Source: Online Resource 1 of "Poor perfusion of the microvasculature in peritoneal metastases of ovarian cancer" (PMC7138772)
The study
The authors image small blood vessels in living patients during abdominal surgery for advanced epithelial ovarian cancer (EOC) or a suspicious adnexal mass. They compare vessel layout and blood flow in peritoneum and in peritoneal metastases, and also examine biopsies by histology and 3D imaging.

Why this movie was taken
It gives example recordings from the two kinds of site. Four clips play one after another: the first two are peritoneum that looks normal by eye, the third and fourth are within a peritoneal metastasis of EOC. A hand-held incident dark field camera (CytoCam) rests lightly on the tissue. No dye is used: green light (530 nm) is absorbed by haemoglobin, so red blood cells, and vessels containing them, look dark. Normal peritoneal vessels are often embedded in fat tissue. The recorded field is 1.55 × 1.16 mm. Recordings were 3 s per site at a camera rate of 60 frames per second; the frame interval in this file is not stated, and no clock or scale bar is visible in the frames seen.

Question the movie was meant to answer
How are the small vessels arranged, and how does blood move through them, at each kind of site?

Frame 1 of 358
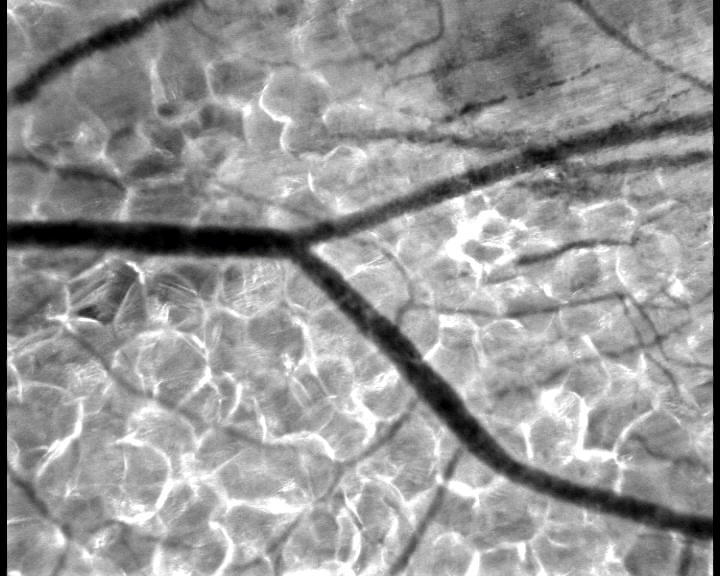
The peritoneum here is supplied by an orderly microvascular tree running through fat. Arterioles feed capillaries that pass close to adipocytes, exchanging oxygen, fatty acids and fluid, and venules collect the blood again. Haemoglobin supplies the contrast, so each dark band is the column of red cells inside a vessel; the wall and any cell-free plasma layer are not seen.

This first clip is peritoneum that looks normal by eye. Rounded adipocytes, many around 100 µm across, pack the tissue, with bright scattering at their borders. A trunk roughly 60 µm wide joins two slightly narrower, smooth and gently curving branches, while much finer vessels thread between and over the fat cells. The trunk's dense, unbroken column shows it is full of red cells. A few of the thinnest vessels look beaded, probably red cells in single file separated by plasma. The upper right is more fibrous, probably collagen-rich connective tissue with few adipocytes.

A single frame cannot show flow, so the fork may be an arteriole dividing or venules merging. The direction in which red cells move will decide, and the later clips will test whether metastases keep this hierarchy and perfusion.

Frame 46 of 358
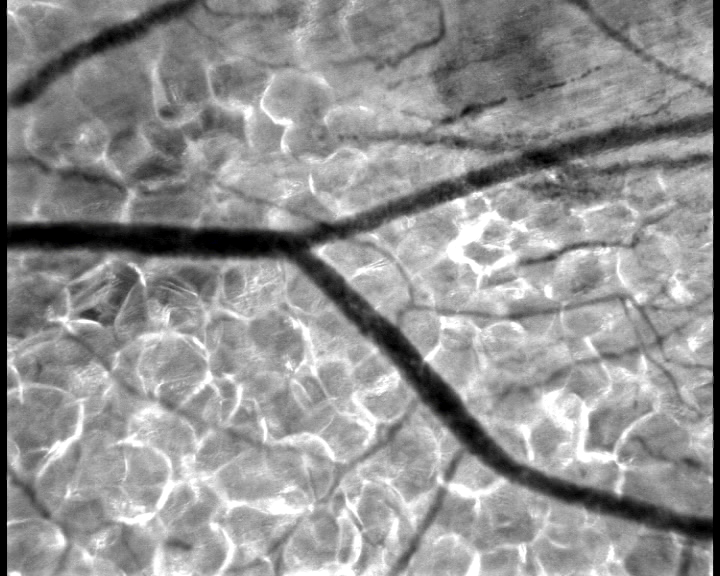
Blood is streaming through the peritoneal tree while its layout and calibre hold. Over the first eleven frames the grain in the branch running to the fibrous side moves away from the fork, by roughly 30–45 µm per frame and fastest along the vessel's axis. The fork is therefore not two venules merging; most likely it is an arteriole dividing, unless the other branch supplies this one. The flow of that other branch and of the trunk is too dense or too fast to follow.

Two finer vessels move more slowly: one between fat cells beside this branch, at about 8 µm per frame away from the fork, and a looping one in the fibrous zone, at about 15 µm per frame down toward the fat. Slower transit there gives time for exchange with the tissue. After frame 11 the red-cell pattern jumps, and cells in the larger vessels can no longer be matched between frames, although their grain keeps changing.

No vessel visibly constricts or dilates, but vasomotion usually takes several seconds per cycle, so this short stretch cannot exclude it. The capillaries between fat cells keep a steady contrast, which suggests a stable red-cell supply.

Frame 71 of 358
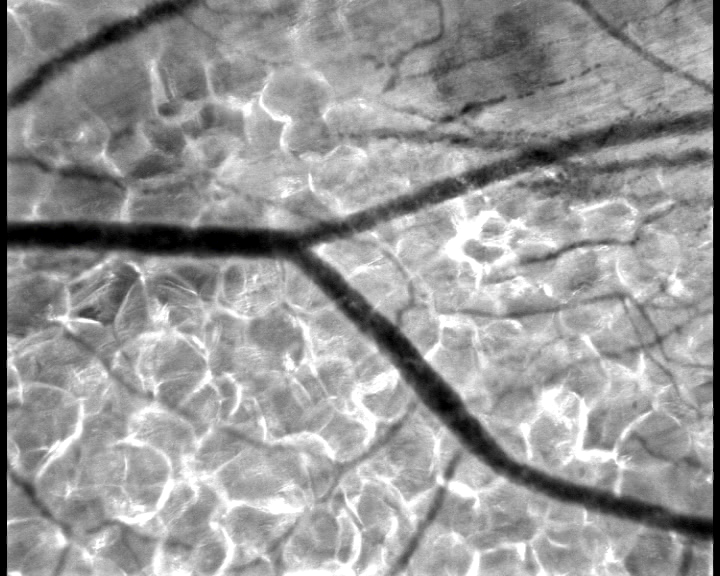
Red cells redistribute in the fine vessels, while the larger ones keep a steady supply. In the fibrous zone, the looping vessel carries cells down toward the fat, and the stretch it used to end in gradually pales while a second path beside it darkens. The train has probably shifted to the other daughter vessel at that split.

Just right of the fork, the fine vessel between the adipocytes loses contrast in its segment nearest the fork, but only in this last frame; up to the frame before, it had been as dark as ever. That is a brief gap, probably plasma passing between red cells, not a closing vessel. The small curved vessel joining it there has not changed.

Capillary red cells often travel in uneven trains, so such fading needs no active response. The trunk and both branches keep their calibre and remain full, so nothing suggests that a change in tone upstream caused it.

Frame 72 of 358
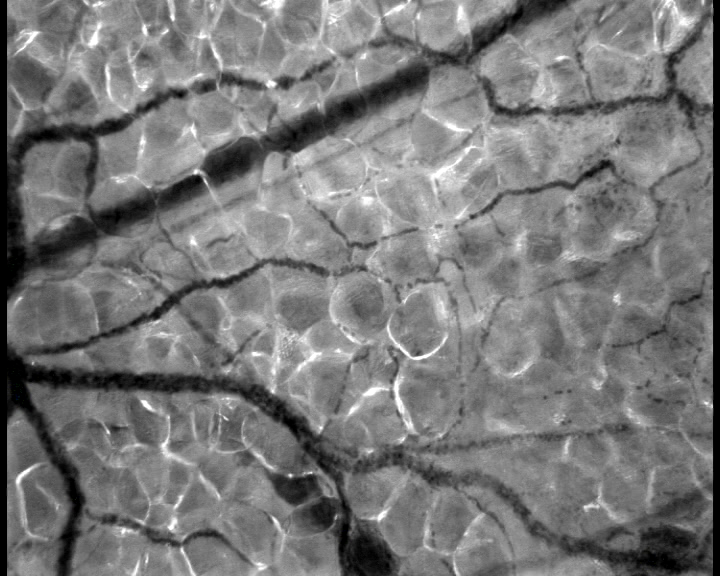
This is a second site of normal-looking peritoneum, so the differences from the last frame are between places, not a response of the first vessels. Here the fat is served by a fuller hierarchy. A straight vessel about 50–55 µm wide runs beneath the adipocytes. More superficial, winding vessels join a large trunk at the left edge and branch down to capillaries that follow the borders of individual fat cells.

That arrangement keeps each adipocyte close to blood for oxygen and fatty-acid exchange. Several capillaries appear as rows of separate dark dots, consistent with single red cells spaced by plasma, while the wider vessels hold continuous, grainy columns. The deep vessel's stepped outline is probably refraction by overlying lipid-filled cells, not constriction.

The straight vessel may be an arteriole and the irregular ones collecting venules, but one frame cannot show flow direction; the way their red cells run will tell.

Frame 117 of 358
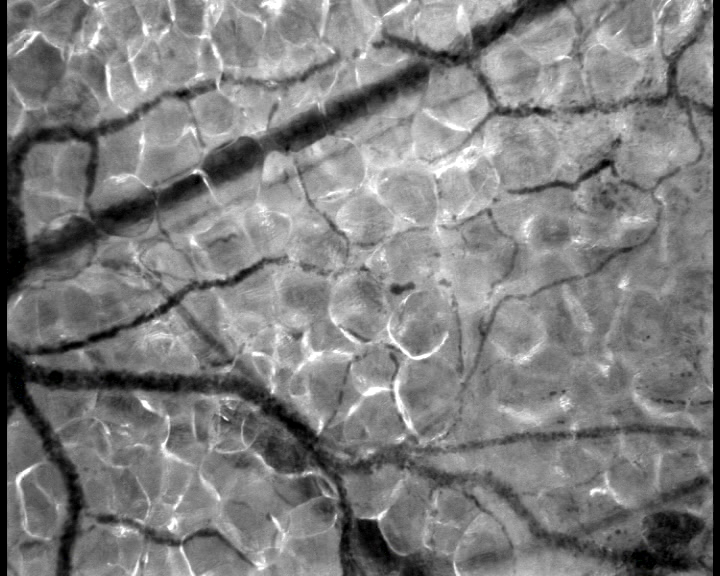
Blood is draining from the middle of this fat lobule faster than it is replaced, while the larger vessels stay full. Red cells in the winding vessel run toward the large trunk, as do those in the lower branch and the lower-left vessel, the last two at about 30 µm per frame early on. These are therefore collecting venules. At its far end the winding vessel has lost its inflow: the tail of its column pulls back by about 190 µm after frame 83, until a short dark plug remains beside a large adipocyte. The plug's leading end hardly moves.

Elsewhere columns part and leave gaps. In the vessel toward the fibrous side, one piece drains into the winding vessel while the other creeps the opposite way, by 2 µm per frame or less. Above the deep vessel, cells leave the gap toward the trunk on one side and away from it on the other, at about 10 µm per frame.

Blood thus leaves a paling patch in both directions, as light camera pressure would cause; in other tissue, probe pressure slows or stops venular flow [PMC2915944]. Pressure is not recorded, and reduced upstream supply could look alike. No supplying vessel visibly narrows. The deep vessel keeps its steps at adipocyte borders, favouring refraction.

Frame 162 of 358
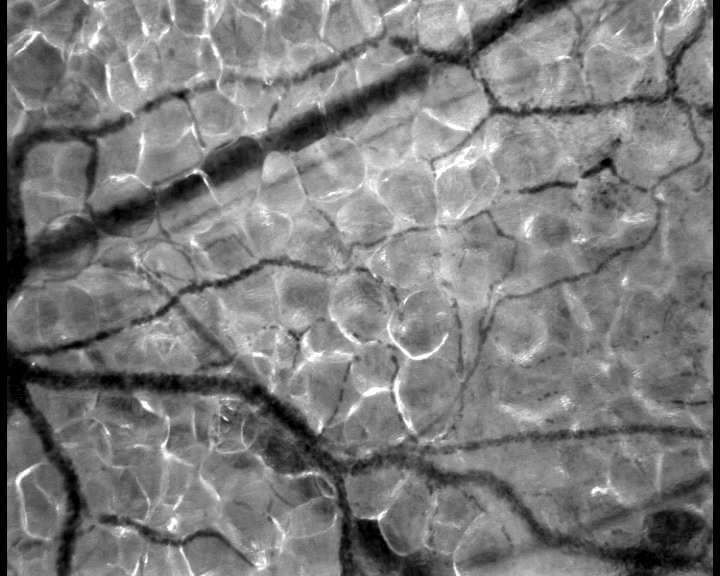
Red cells are returning to the emptied vessels as drainage speeds up, so the loss was reversible. The pale stretch of the winding vessel refills after about frame 145 with cells arriving from its capillary junction, not from the trunk. They still run toward the trunk, now at about 16 µm per frame instead of 8–10, which confirms a collecting venule. The stranded plug creeps the same way, thins and joins the column.

Above the deep vessel, the limb whose blood had been running away from the trunk slows and then reverses at about frame 155, bringing cells back into the gap. The two parts then run in one direction, toward the trunk. The capillary descending from beside the deep vessel looks paler for a moment because a plasma gap is passing; its cells keep moving toward the winding vessel and also speed up.

Faster flow and refilling in several separate vessels fit easing camera pressure, though a change in driving pressure could do the same. The short dark segment near the fibrous side stays isolated and shifts by 2 µm per frame or less, so its blood is almost stagnant. The deep vessel stays steady.

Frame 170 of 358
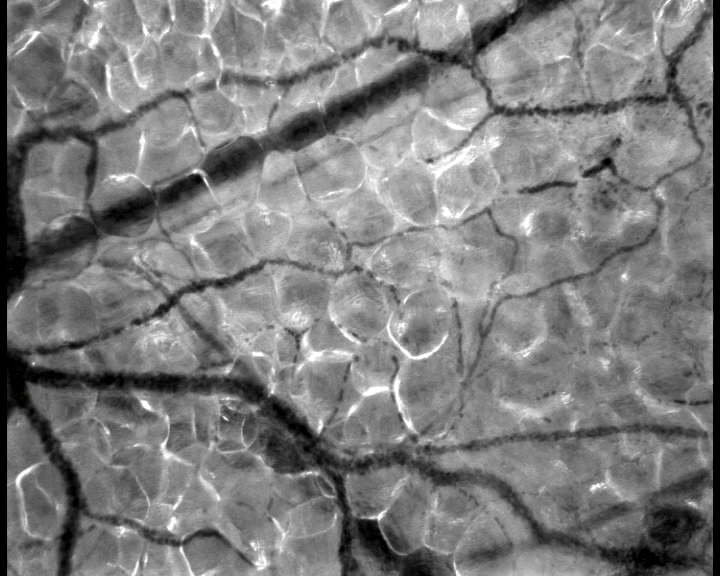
Venous drainage through this lobule is running freely, so the capillary mesh and the winding venule fill together. The capillary descending from beside the deep vessel sends red-cell trains down its lower stretch at about 12 µm per frame. They meet blood from the capillary along the adipocyte border, pass the short link and enter the winding vessel, which carries them on to the large trunk. Two inflows into one outflow are what a venule collecting from capillaries should show.

The darkening of the lower capillary is thus the arrival of denser trains, not a vessel opening. The gap above the deep vessel is closed, with blood there still heading to the trunk, and the small side vessel at the lower left drains into its parent.

The short segment near the fibrous side has barely changed, so near-stasis persists locally beside brisk flow. The deep vessel and large trunk keep their calibre, and no change in tone is needed to explain the refilling.

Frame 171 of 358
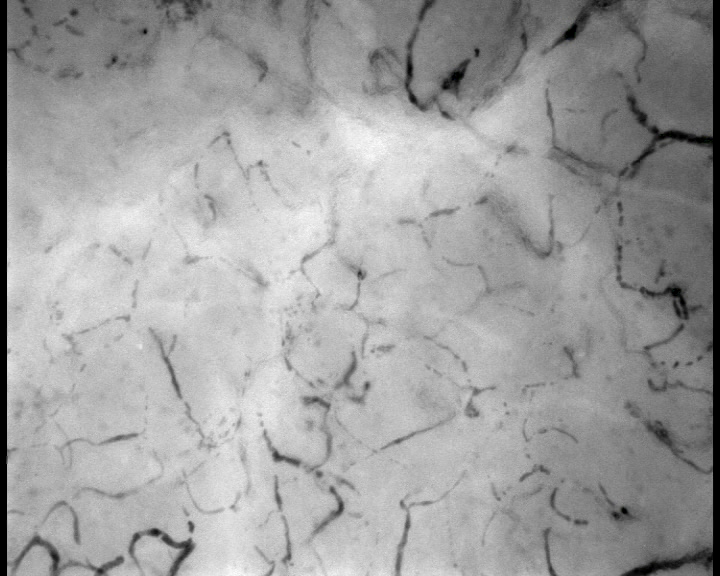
The metastasis is fed by a disordered network instead of the peritoneum's branching tree. This is the third clip, at a different site, so the contrast with the last frame is not a change in those earlier vessels. Adipocyte outlines are absent, and pale, fairly uniform tissue takes their place, probably tumour and collagen-rich stroma that have displaced the fat.

Most vessels here are only about 10–15 µm wide. They bend sharply, loop or coil, change calibre along their length and join at odd angles, with no dominant trunk in view. In other tumours, sustained VEGF signalling drives sprouting without normal pruning and maturation, and the same may apply here.

Many red-cell columns are short or broken into dots. Plasma gaps, uneven filling or vessels diving out of focus could each cause this, so the network may be better connected than it looks. Light camera pressure could also empty thin-walled vessels. Whether these red cells move steadily, intermittently or not at all needs later frames.

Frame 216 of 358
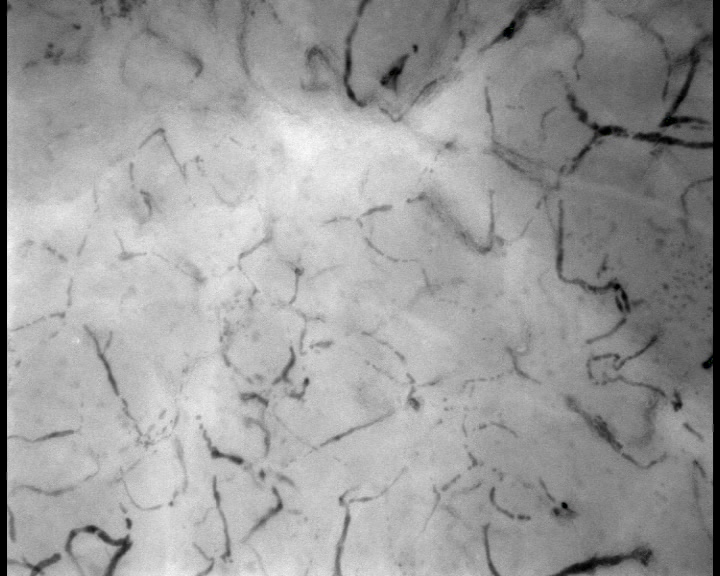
Red cells move in some vessels of this metastatic network and stand still in many others. Below the Y-shaped junction, a beaded column that hardly moved at first surges at about frames 200–210, by more than 10 µm per frame, and becomes almost continuous. It runs toward the Y, and pale plasma gaps then leave through the broader vessel beyond it. The Y is therefore a meeting of small vessels draining into a larger one, as in a venule.

In the middle of the tissue, a thin vessel first carries its cells slowly one way and then reverses at about 5 µm per frame. The return bridges a gap between two segments while the stretch beyond fades. An arched capillary lower down shuttles its cells to and fro over tens of micrometres. Weak, changeable pressure differences across a looped network could produce such reversals. The surge comes as the camera's slide turns back, so dragging on the tissue may contribute.

Most other columns and knots keep their pattern, so their blood is nearly static.

The slide brought the forked vessels at the right into view. A vessel roughly 20–30 µm wide at the lower right ends abruptly, probably by diving deeper; this qualifies my earlier statement that no larger vessel was in view.

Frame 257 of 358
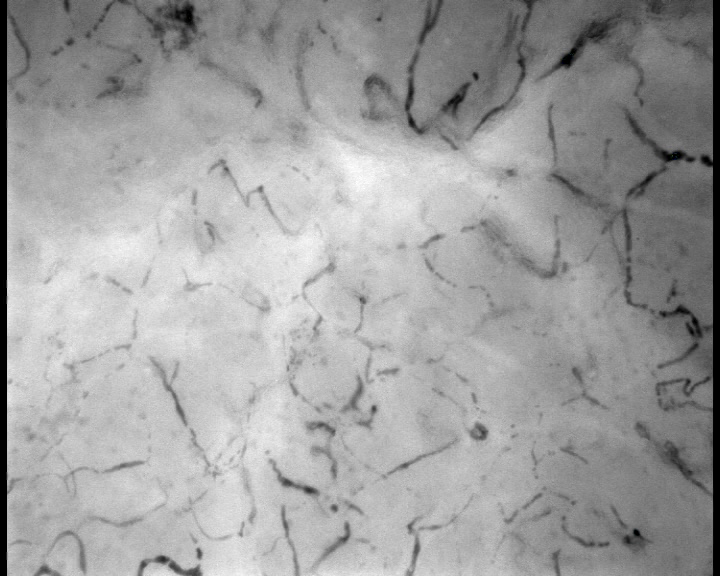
Perfusion of this metastatic network is patchy: a few capillaries carry moving trains while neighbours stand still. In the zigzag capillary of the upper left part, a plasma gap that had opened beyond the first bend passes on, and red cells follow it away from the bend at about 10 µm per frame, so the column becomes continuous again. The link from the dark central knot toward the right slides away from the knot and empties late in this stretch.

The vessel below the Y keeps feeding toward the junction at about 2 µm per frame and fills up to it, then slows almost to a stop with its column beaded again. The thin central vessel creeps backward and then turns forward once more, so its flow is to and fro.

Opposite changes in different vessels argue against uniform compression. Uneven red-cell partition at irregular junctions and shifting pressure differences fit better, although the sliding camera may also tug on the tissue. The central knot now resolves as a small ring, suggesting a tight coil.

The straight link beside the knot, the V-shaped vessel at the left and the thick loop at the lower left keep the same grain throughout, so their blood is close to static rather than merely dense.

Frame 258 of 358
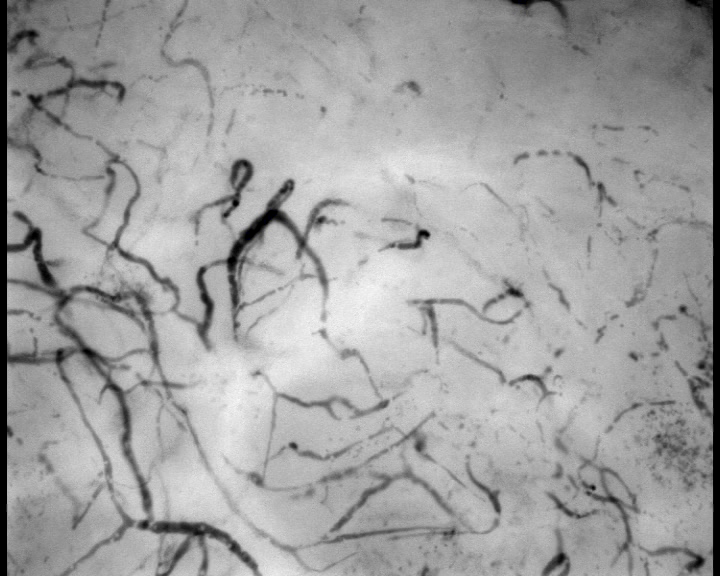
The metastatic network is denser at this site, but still lacks the ordered tree of normal peritoneum. This is the fourth clip, another field within metastasis, so vessels did not grow or fill since the last frame. Vessels crowd one side, where they cross, loop and rejoin, and thin out on the other; no adipocyte outlines interrupt the pale tissue. Several columns are about 20–30 µm wide and continuous, so parts of this network hold plenty of red cells. The widest gives off a narrow hairpin and much thinner branches, beside a vessel coiled into a small loop. Such shapes would suit angiogenic sprouting with poor remodelling.

Some vessels stop bluntly at a pale zone, probably by diving or emptying. On the sparse side, a patch of scattered, red-cell-sized dots follows no vessel; these may be red cells leaked from fragile walls, or blood smeared on the surface. Later frames must show whether the full vessels actually flow.

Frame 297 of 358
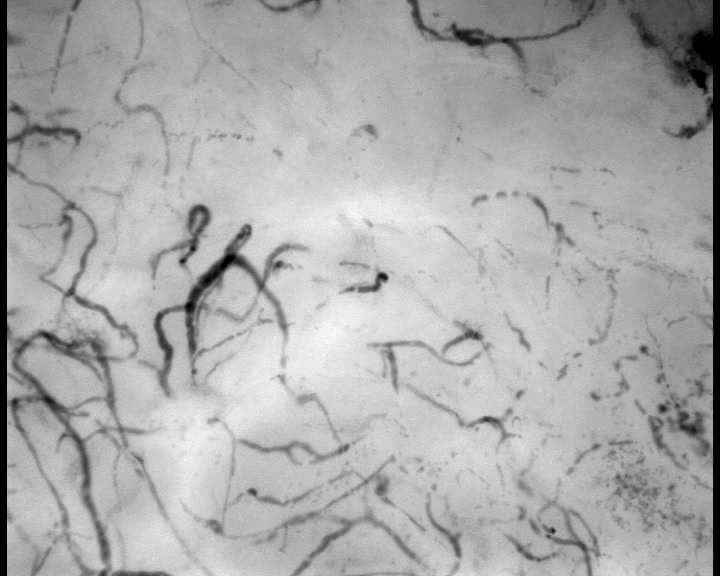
Blood in the fuller vessels of this metastasis is almost standing still, although they hold plenty of red cells. In the lower limb of the widest vessel, the dark stretches and pale gaps keep their places in the tissue, apart from a slight shift of the gap at its top. The long descending vessel likewise keeps its grain over most of its length. The widest vessel itself is too uniformly dark to judge.

Slow movement survives in a few places. In the limb beside the widest vessel, gaps creep toward it at about 2 µm per frame and then halt at about frame 285. A kinked thin vessel beneath its arch fills because a plasma gap slides along it, away from the widest vessel, with red cells behind it; blurring late in this stretch is not the main cause.

A vessel can thus be wide and full without being perfused, as outflow resistance, leakage with high tissue pressure, or the camera's weight might cause. In other patients, nearly half the vessels in peritoneal tumours carried no flow [PMC7925603].

The dashed row and the dark-tipped segment are static too. The scattered dots move with the tissue as the camera slides, so leaked red cells or blood stuck to the surface remain possible. A broad curved vessel and an irregular dark area, perhaps pooled blood, come into view.

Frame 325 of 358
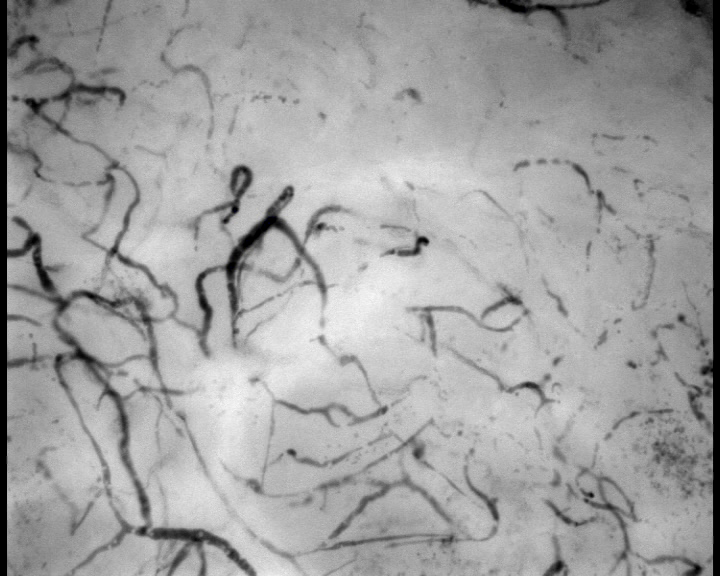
Near-stasis persists in this metastatic network, with only a few vessels creeping. The lower limb of the widest vessel looks more segmented, but its dark stretches and gaps sit where they were before; focus was soft at the start of this stretch and has sharpened, which accounts for the change. In the limb beside it, movement resumes after about frame 305, and the gaps again creep toward the widest vessel at 1–2 µm per frame. A halt and restart without a change in calibre suggest a very small driving pressure.

The dark-tipped segment near the centre and the small looped vessel beside the widest one do not change.

Camera sliding reveals more of the wiring. The long descending vessel joins one about 25 µm wide, from which several thin branches fan out, and thin vessels elsewhere close into a triangle. Such loops could let blood bypass tumour tissue when flow does occur, but the cells in these vessels are not visibly moving now.

The pale zone where vessels end bluntly travels with the tissue, so it is probably dense, scattering stroma or tumour hiding their continuation, although local emptying remains possible.

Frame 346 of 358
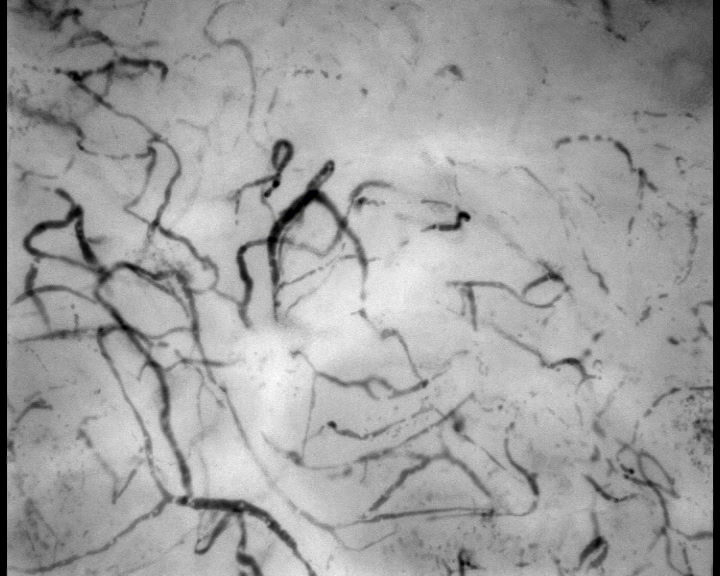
This metastasis has closed loops as well as branches, so red cells would have parallel routes between the same two points. As the camera slides, a dark vessel at the left turns out to split: one limb drops straight to the ring-shaped vessel below, while the other curls outward, narrows abruptly and appears to rejoin near the same place, although two vessels crossing in depth could look alike. Models of tumour networks suggest that short routes can take blood from longer ones [PMC2682204].

Here, however, the straight limb of the loop hardly moves. In a thin vessel entering the ring, a plasma gap advances a short way toward the ring and then stops. Beneath the arch, the kinked vessel carries another gap slowly away from the widest vessel, and the limb beside the widest vessel still creeps toward it. The lower limb of the widest vessel keeps its gaps in place, as do the dashed row, the dark-tipped segment and the coiled vessel. Near-stasis is therefore the rule, over a short recording.

A second patch of fine dots beside the ring-shaped vessel also moves with the tissue; leaked red cells or tiny out-of-focus capillaries are both possible.

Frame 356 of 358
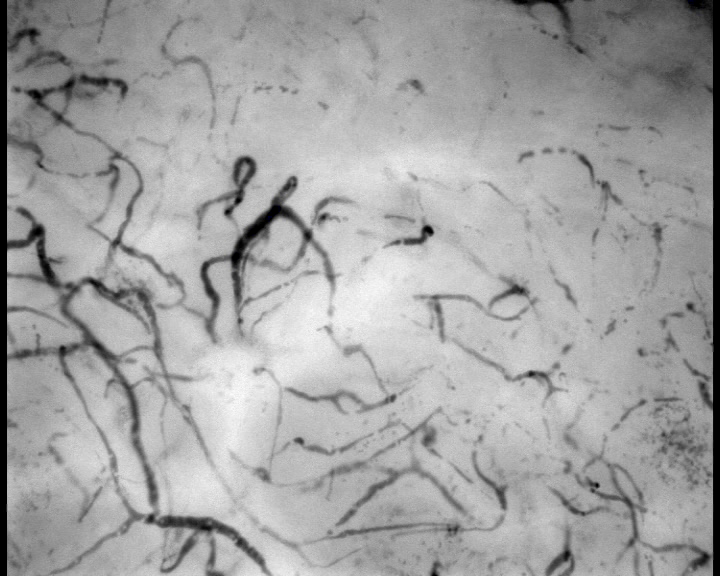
The metastatic network keeps its wiring, and most of its red cells keep their places within it. In the lower limb of the widest vessel, dark stretches and pale gaps stay fixed relative to the tissue while the whole field slides quickly, so the apparent rearrangement is movement of the tissue and not of blood. The dashed row, dark-tipped segment and coiled vessel are unchanged as well. Dense, steady flow would not leave individual gaps in place, so near-stasis is the better reading for these vessels. Only the widest vessel itself is too dark to judge.

The limb beside the widest vessel still creeps by about 1 µm per frame.

The ring-shaped vessel stays filled around its circuit, supporting a loop with parallel routes, but overlap in depth is not excluded. A larger patch of fine dots now comes fully into view on the sparse side. It has no vessel-like order and does not stream, so leaked red cells or blood stuck to the surface still fit.

Across the clips, peritoneal vessels serving fat carry mostly moving blood toward collecting trunks, whereas crowded, looping metastatic vessels hold blood that shuttles, creeps or stands still.

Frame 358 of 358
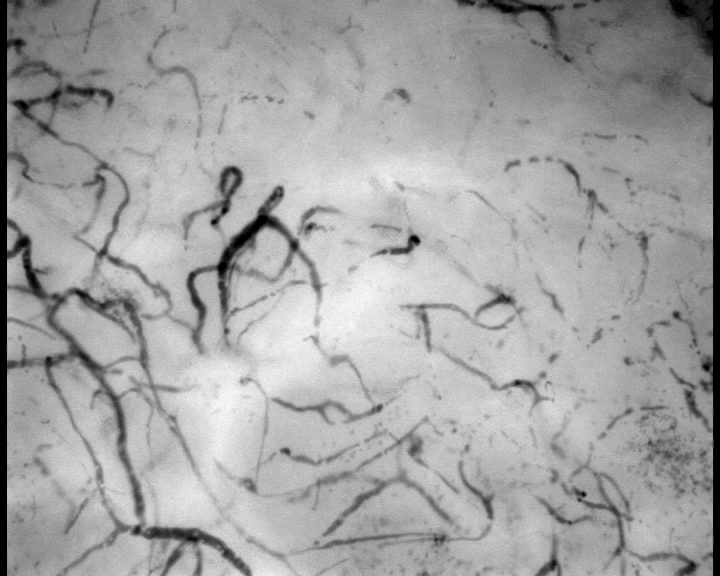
The metastatic network shows no clear physiological change between these last moments: vessel calibres, loops and bends all hold, and the tissue only slides quickly under the camera. That is expected over so short an interval, since growth and vasomotor changes are far slower.

In the lower limb of the widest vessel, the dark bead near its lower end stays fixed relative to the tissue, as it has throughout this clip. Its segmentation is therefore stationary: red cells at rest between plasma gaps, a crossing branch or a fold in the wall. The coiled vessel, dashed row and dark-tipped segment also keep their patterns, so a vessel's fullness here says little about whether it delivers oxygen.

The dot patches keep their place beside the vessels without streaming, so leaked red cells or surface blood remain possible. The contrast in layout between the sites is clear, and so is the scarcity of movement at this last one; whether tumour biology, surgery or the camera's weight stopped the blood cannot be told from the recording.

